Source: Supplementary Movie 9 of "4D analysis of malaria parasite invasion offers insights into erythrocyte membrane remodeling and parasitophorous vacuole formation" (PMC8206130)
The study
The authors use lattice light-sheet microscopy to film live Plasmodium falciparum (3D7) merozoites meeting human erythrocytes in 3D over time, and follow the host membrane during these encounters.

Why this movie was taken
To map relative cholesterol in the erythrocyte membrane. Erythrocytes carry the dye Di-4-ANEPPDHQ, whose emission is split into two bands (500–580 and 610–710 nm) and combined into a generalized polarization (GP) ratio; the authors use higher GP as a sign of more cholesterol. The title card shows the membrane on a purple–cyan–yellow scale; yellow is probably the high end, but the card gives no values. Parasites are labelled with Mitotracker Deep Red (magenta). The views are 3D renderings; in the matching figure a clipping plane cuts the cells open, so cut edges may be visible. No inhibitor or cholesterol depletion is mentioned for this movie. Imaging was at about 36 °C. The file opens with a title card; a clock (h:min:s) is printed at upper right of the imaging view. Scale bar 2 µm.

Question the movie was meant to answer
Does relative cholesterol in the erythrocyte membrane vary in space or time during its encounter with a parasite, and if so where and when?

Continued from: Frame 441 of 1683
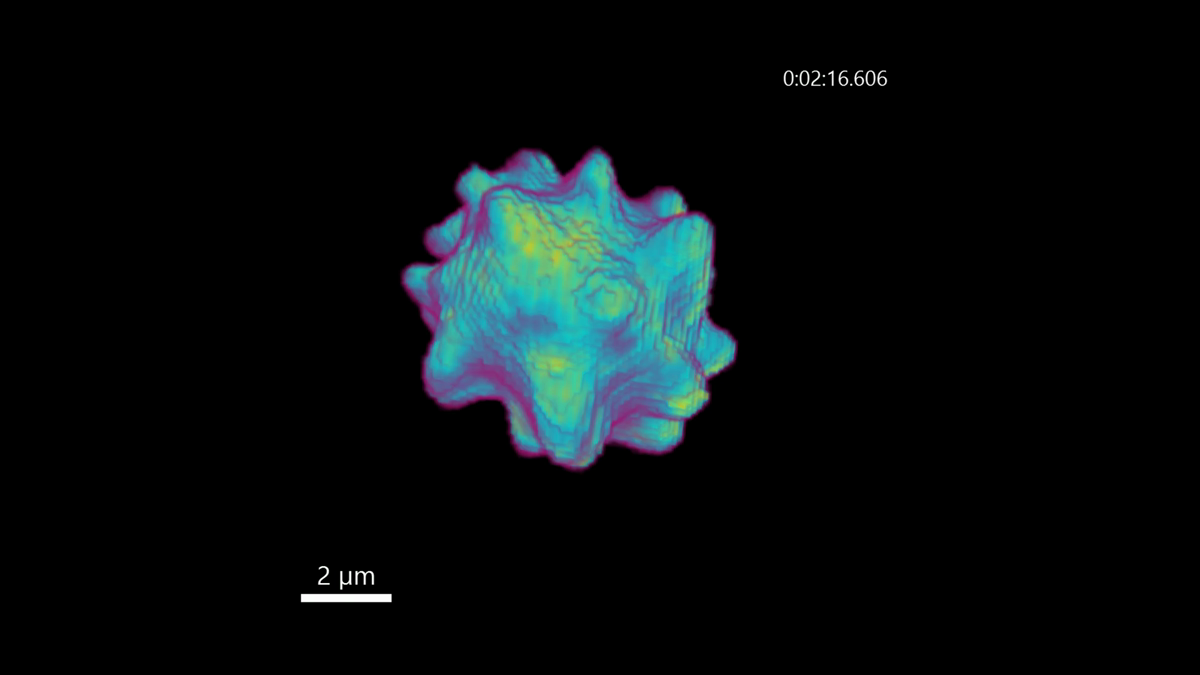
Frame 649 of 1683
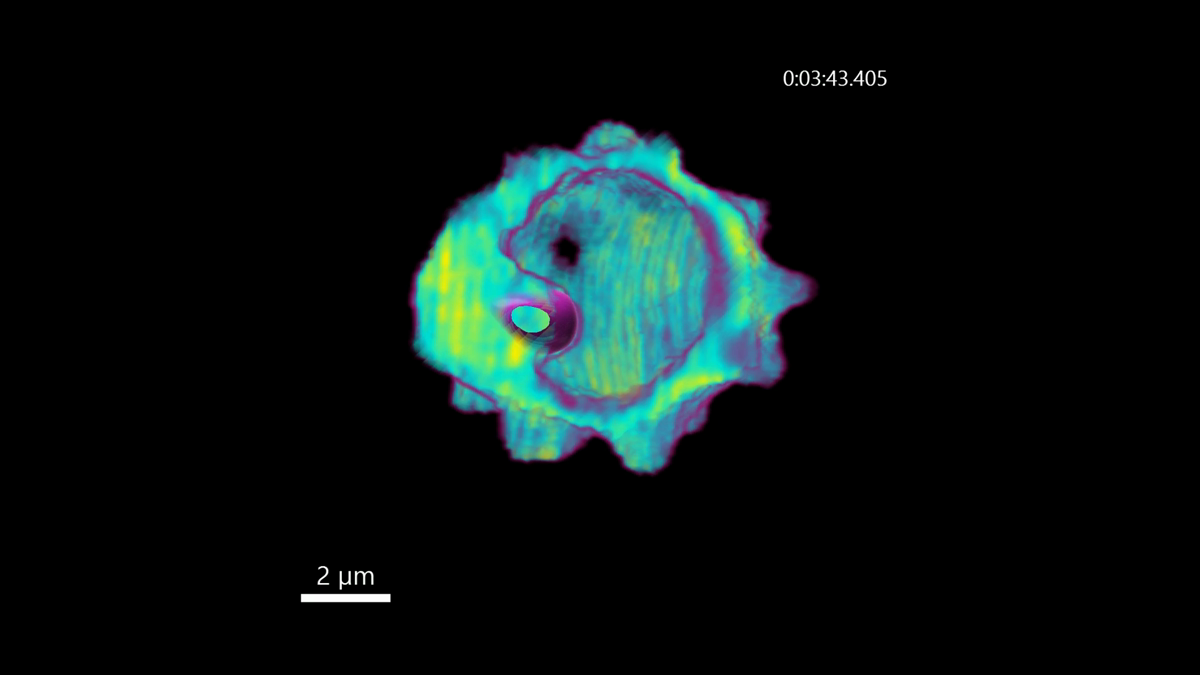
The merozoite is now inside the erythrocyte's outline, which supports entry over letting go as the reason the surface hollow flattened after 45 s. With the cell cut open at 2:24, the Mitotracker-labelled body sits just beneath one flank, where dye-bearing host membrane folds into the cell interior around it. Its signal fades near 2:54 but is strong again in the same place by 3:33, so the parasite has probably settled in a parasitophorous vacuole against the cell surface. The view cannot show whether that vacuole has sealed and separated, or when entry finished.

Turning the cell carries the 2 µm high-GP patch I noted at 136 s onto the very flank that hides the parasite. In the cut view this flank reads broadly high throughout, well above the opposite wall, and small high patches sometimes hug the fold. Order is therefore raised around the parasite's position. The cut through the body itself reads intermediate, but it cannot isolate the vacuole membrane, and cut faces may look brighter than intact surface. Low GP along the fold also follows other cut edges and may be rendering.

The projections persist, so the erythrocyte has not recovered from echinocytosis. The dark gaps in the far wall are probably weak signal, not pores.

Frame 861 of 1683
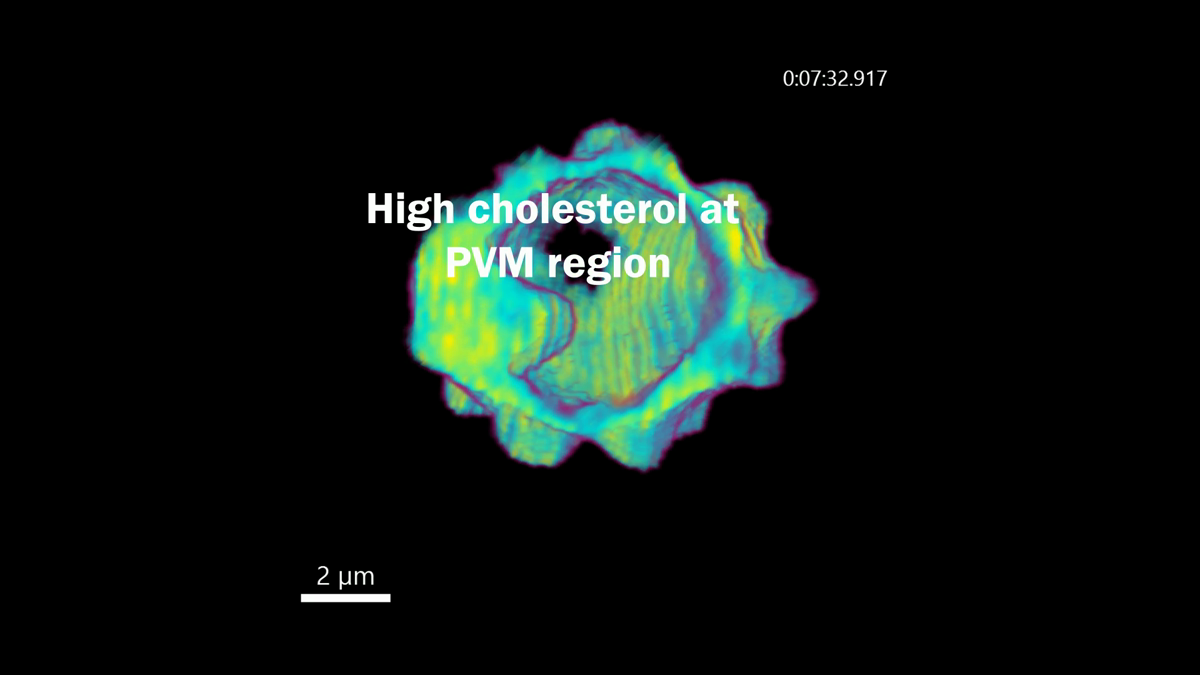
The parasite-side flank of the erythrocyte keeps high GP for nearly four more minutes, in a broad area beside the infolded membrane, and the authors caption this as high cholesterol at the PVM region. Because cholesterol mixes through a fluid bilayer in seconds, such persistence could mean something retains ordered lipid there, perhaps vacuole membrane or rhoptry lipid. The support is partial: GP also drifts up on the far wall and opposite rim, so the flank's lead narrows and part of its rise belongs to the whole cell, probably from changed lipid packing or dye bleaching. Vacuole and plasma membrane may also overlap too closely to separate.

The infold holds its place, consistent with a merozoite settled at the cell edge. Its Mitotracker signal comes and goes, strong again around 4:26 and 5:18, then is barely shown after about 6:40. Recovery after each fade argues that changing concealment by membrane explains much of it; bleaching may explain the final loss as well as falling mitochondrial potential would.

The projections barely move, so the echinocyte has stabilized without recovering, over five minutes after crenation began. From other work, recovery often takes 5–10 minutes (PMC4344246).

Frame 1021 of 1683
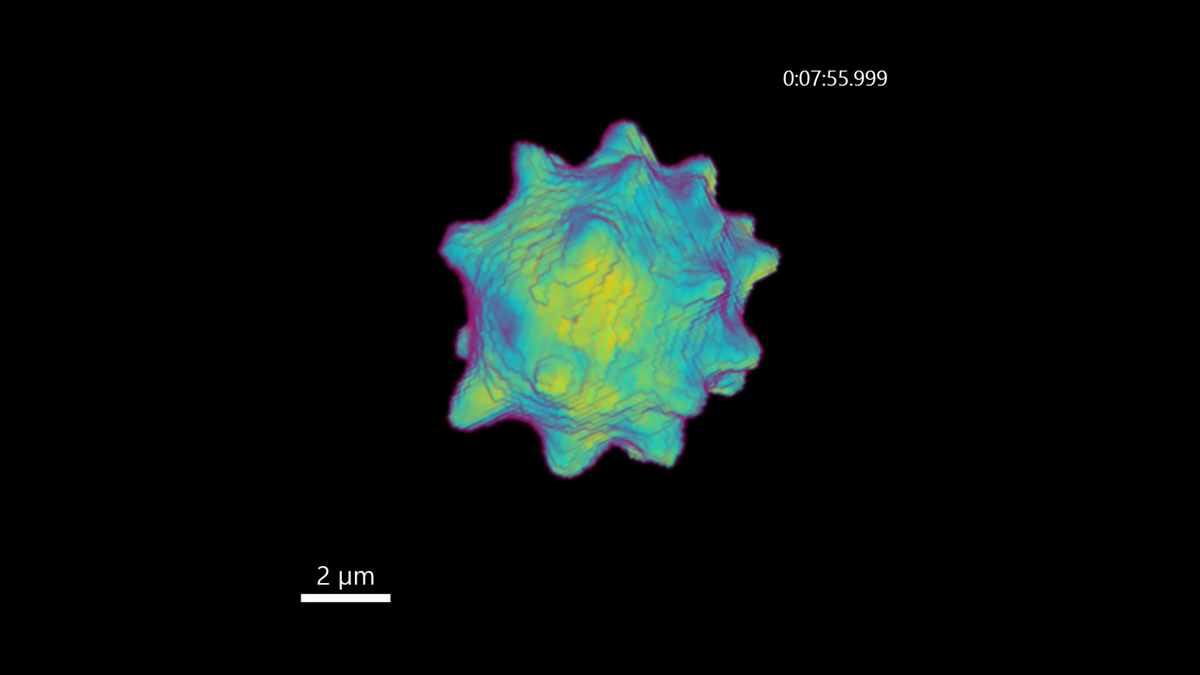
The erythrocyte remains an echinocyte at 7:56, and its parasite-side flank still carries the strongest high-GP domain, more than seven minutes after the compact contact patch. The clock holds at 7:56 while the cut-away is withdrawn and the cell is turned, so the apparent filling-in of the cell is not healing or reshaping. The flank stays high on the intact surface, so its signal is not just brightening at a cut face. Turned outward, it appears as a fairly smooth face ringed by spicules, with a core of highest GP about 2.5 µm across and a weaker surround.

That is wider than a merozoite, so the signal is probably not vacuole membrane alone; plasma membrane lying over it may contribute, or ordered lipid may have spread beyond it. The face shows no obvious open entry pit, consistent with a resealed surface, though a narrow neck would be below resolution. The parasite or its vacuole might locally resist spicule formation, but a chance gap between spicules would look similar. With no distinct Mitotracker body shown, the link to the parasite rests on its earlier position.

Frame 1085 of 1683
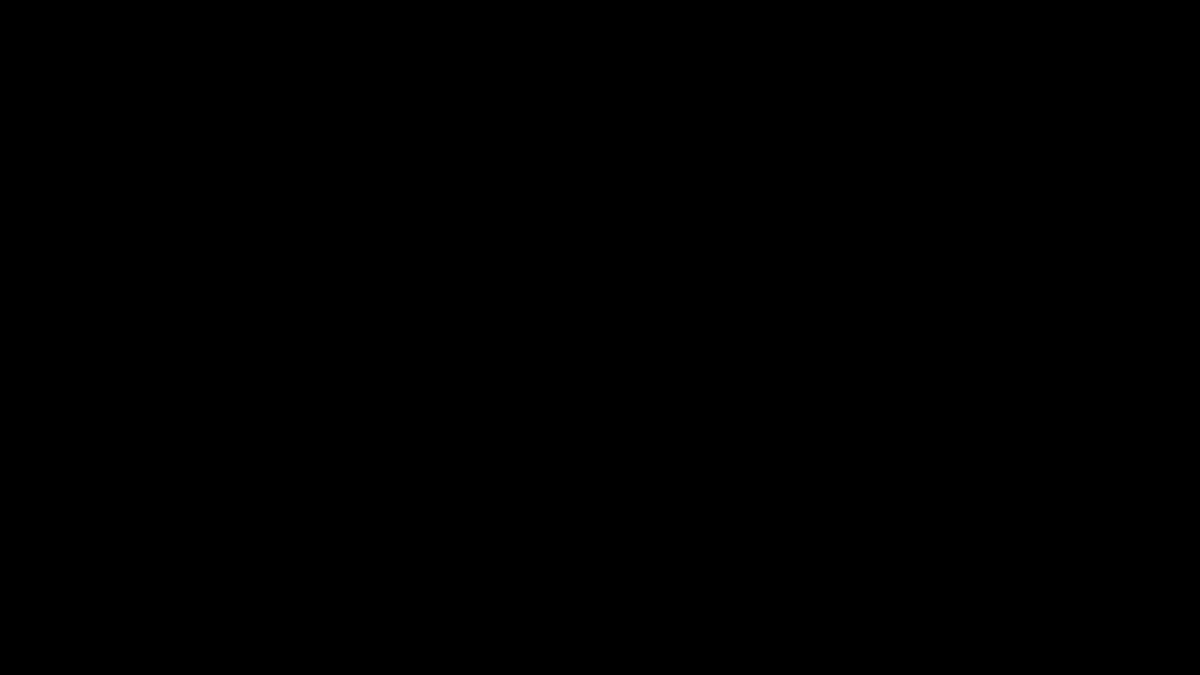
The erythrocyte and its merozoite are out of view because the first sequence has ended on a black frame, so their disappearance is not lysis and host membrane order cannot be read.

This encounter leaves two high-GP phases that may not share a cause. A compact patch accompanied contact and blurred as the hollow flattened by about 63 s, while a broader domain marked the parasite-side flank for minutes after entry. A diffuse high patch on the invaded flank bridges part of the gap, but the cell then crenated and turned, so one domain cannot be followed continuously into the other. The first could reflect attachment, local curvature or rhoptry discharge. The second could reflect vacuole membrane, lipid retained near it, or packing altered by echinocytosis.

If another encounter follows, an invaded host that stays smooth would be the most useful: high GP beside its parasite would argue against crenation as the cause.

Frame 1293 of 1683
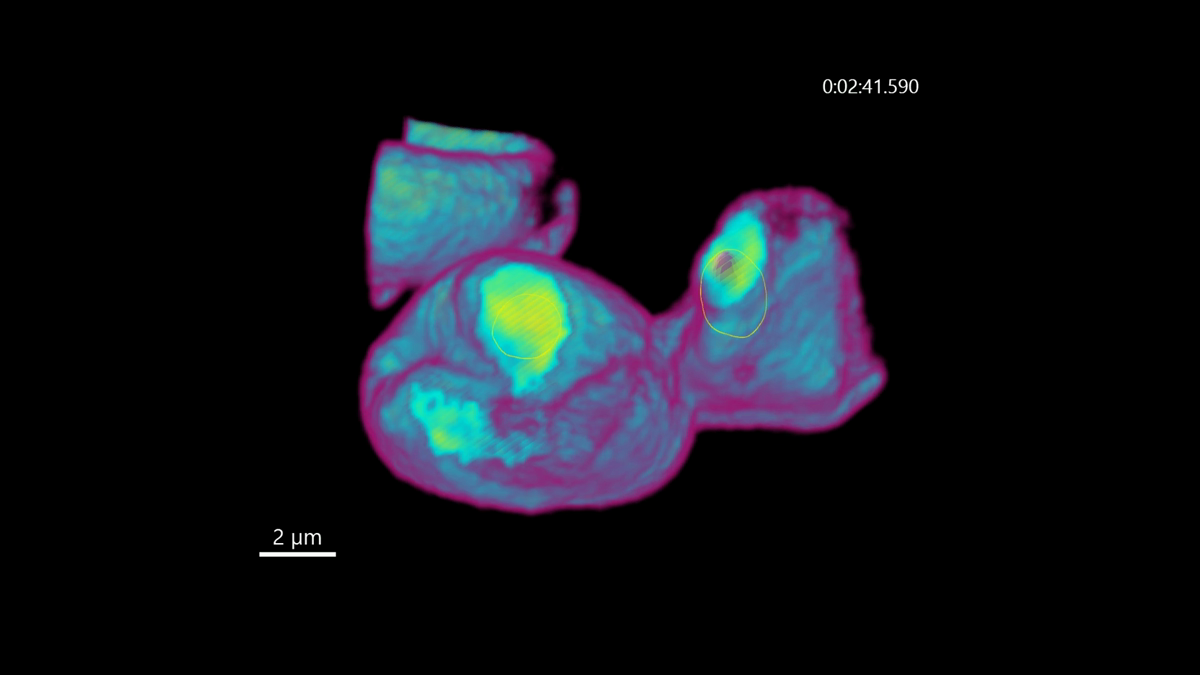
Two touching erythrocytes take up parasites in quick succession, and each then shows a compact high-GP domain there while still uncrenated, which argues against echinocytosis as the cause at this stage. A cluster of Mitotracker-labelled bodies appears beside their junction at 0:59. One body is on the first cell by 1:18 and covered by host membrane by 1:35, when another lies in the neighbour's dimple; that one is half covered at 1:50 and fully by 1:58. Only their outlines then show, which suggests entry within roughly 25 s each, although slipping beneath a fold could look similar.

Strong domains appear at both sites in the same imaging step, about 2:17, just as both hosts change shape and a third cell barely moves. GP therefore rises after the parasites are covered, which favours local gathering, perhaps from secreted rhoptry lipid, over attachment where ordered lipid already lay.

A rendering effect must be allowed for: the sharp, hatched faces look like slices through the cells, and the reshaping pushes new membrane into that slice. The shifting arc on the dimple rim before contact is probably such a slice. By 2:42 the parasite domains exceed that arc, so slicing alone does not explain them. The dark spot in the first cell's domain is the parasite body showing through.

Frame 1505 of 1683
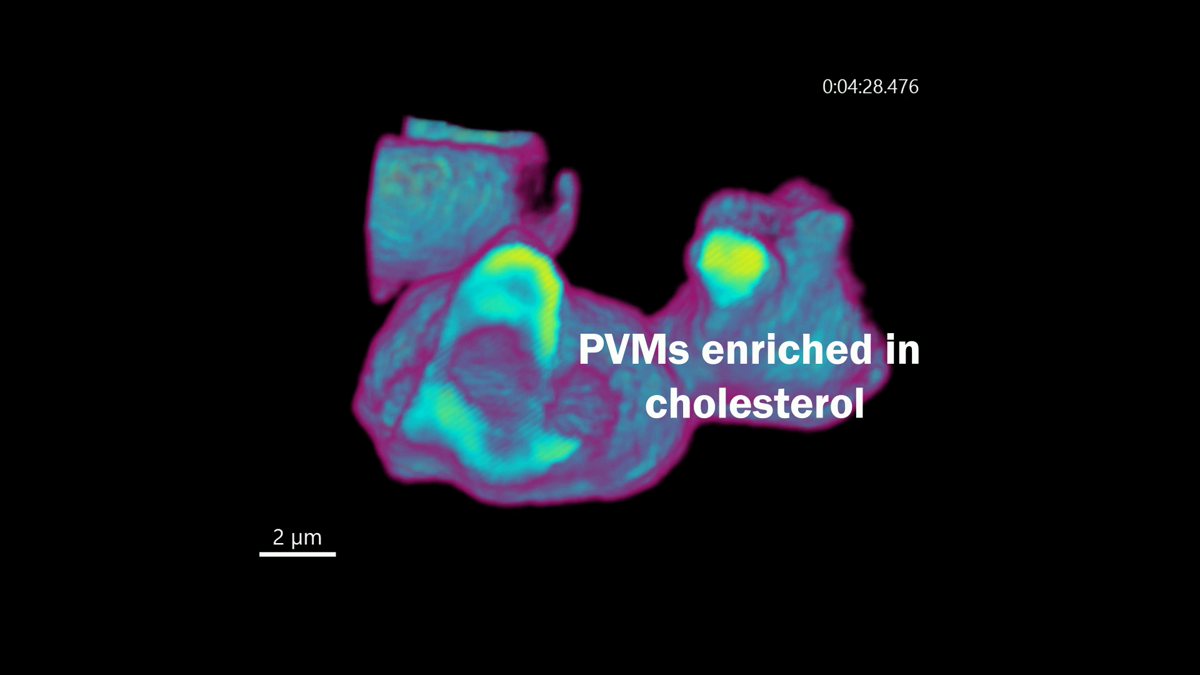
Both parasites now appear enclosed in pockets of ordered host membrane, which the authors caption as PVMs enriched in cholesterol. From about 2:50 the slice through the dimpled host exposes its Mitotracker body inside a cup edged by high GP, which strengthens the case for entry. The body's display ends by 3:23, but the cup's bright rim lasts to 4:28, while the domain in the first-invaded cell becomes more compact, about 1.7 µm wide. Because lipids mix within seconds, persistence for over two minutes suggests something retains order there, such as rhoptry lipid, the vacuole's protein coat or curvature. In established infections the vacuole membrane carries less cholesterol than the host membrane (PMC4058088), so enrichment now would have to be diluted later. Sealing remains unproven.

The enrichment is not exclusive to vacuoles: high GP also spreads along the sliced dimple margin, framing a rounded low-GP surface. That margin shares the slice's brightening but stays below the cup and the other parasite's domain, so the parasite sites lead even among sliced faces.

Both hosts grow angular or knobbly while the third cell's shape and GP hardly change, pointing to a parasite-linked response rather than general drift.

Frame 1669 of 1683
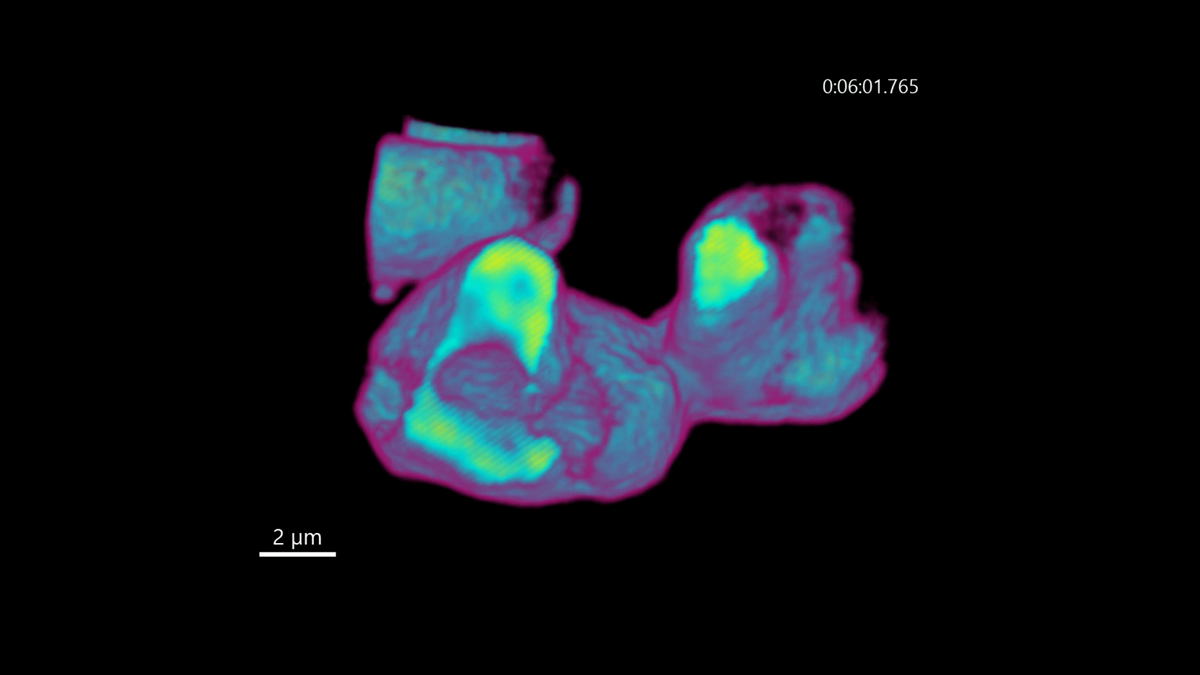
Both hosts keep high-GP membrane at their parasite sites to 6:01, more than three and a half minutes after it became strong. In the dimpled host, the high-GP cup still surrounds a spot of lower GP about half a micrometre across, as expected if vacuole membrane wraps a parasite body, though no Mitotracker is displayed to confirm that. The neighbour's domain slowly widens from about 1.7 to 2 µm, so ordered lipid may be spreading, or the cell may be shifting through the slice that exposes it.

The link running down the cup's side to the dimple margin comes and goes: it is broken near 4:54, long again by about 5:11, broken by 5:45, partly rejoined at 5:54, and broken at the end. Such reversals do not look like a vacuole pinching off once and for all; membrane folding or tilting in and out of the slice explains them better.

Slicing also sharpens these domains' edges and may exaggerate their extent. Retention of cholesterol at the parasites therefore remains plausible but unproven.

The neighbour's knobbly end rounds while its far edge roughens, so host remodelling continues without full echinocytosis.

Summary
A *Plasmodium falciparum* merozoite must bend erythrocyte membrane into a vacuole while the spectrin skeleton resists. From other work, it forms a tight junction, secretes rhoptry material and drives itself in with an actin–myosin motor.

In the first encounter, the host began as a smooth discocyte with uneven GP. A Mitotracker-labelled body overlay its flank by about 10 s and by 42.5 s sat in a surface hollow edged by high GP. The hollow was gone by about 63 s and the crescent blurred, leaving a diffuse high patch. Crenation began at about 106 s and produced a spiny echinocyte by 136 s. By 2:24 the parasite lay within the cell's outline, beside infolded membrane; entry itself and vacuole sealing were not resolved. The parasite-side flank kept broad high GP to 7:56, without recovery from crenation.

In the second, two touching hosts received parasites by 1:18 and 1:35, and host membrane covered both by 1:58. Strong GP domains appeared at both at about 2:17 and persisted to 6:01, while both hosts buckled or roughened without full echinocytosis.

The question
The movie answers partly. GP, and so apparent cholesterol, varies in space and time. It is uneven before contact (frame 125), high at the invasion site (frame 377), broad and then patchy during crenation (frames 429–441), and high on the flank over the internalized parasite (frames 649–1021), including its intact surface. The second example shows enrichment appearing after two parasites were covered (frame 1293) and lasting minutes (frames 1505–1669). There, parasite sites exceed other sliced membrane and an unvisited cell does not change. Parasite-associated enrichment is therefore likely. Its cause and exact membrane are not established: high GP also occurs elsewhere, GP drifts up across the first cell, sliced faces look brighter, and GP can respond to more than cholesterol (PMC5802044). Vacuole and plasma membrane were not reliably separated. In established infections the vacuole membrane is poorer in cholesterol than the host membrane (PMC4058088), so any enrichment may be brief.

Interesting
1. Crenation spread over the first host in about 30 s, beginning some 45 s after the hollow flattened, but the second pair did not fully crenate by 6:01. Published filming also finds that most but not all invasions end in echinocytosis (PMC4344246). Hosts may differ in a calcium or leaflet-imbalance threshold. The difference is clear; the cause is a guess. Image calcium during invasion, and vary external calcium or block the Gardos channel after entry.

2. In the second example, both parasitized cells deformed while a third barely changed. This suggests a parasite-linked local skeletal response; confidence is moderate, with only one bystander. Compare many invaded, contacted and untouched neighbours, with a spectrin or membrane-tension reporter.

3. Both domains in the second example switched on in the same 8-s step as both hosts changed shape, although one parasite had been covered about 20 s longer than the other. Either order rises with host reshaping, or reshaping moved enriched membrane into the slice; confidence is low. Measure GP on the whole segmented membrane in a larger imaged volume, beside an independent cholesterol probe and a vacuole-membrane marker.

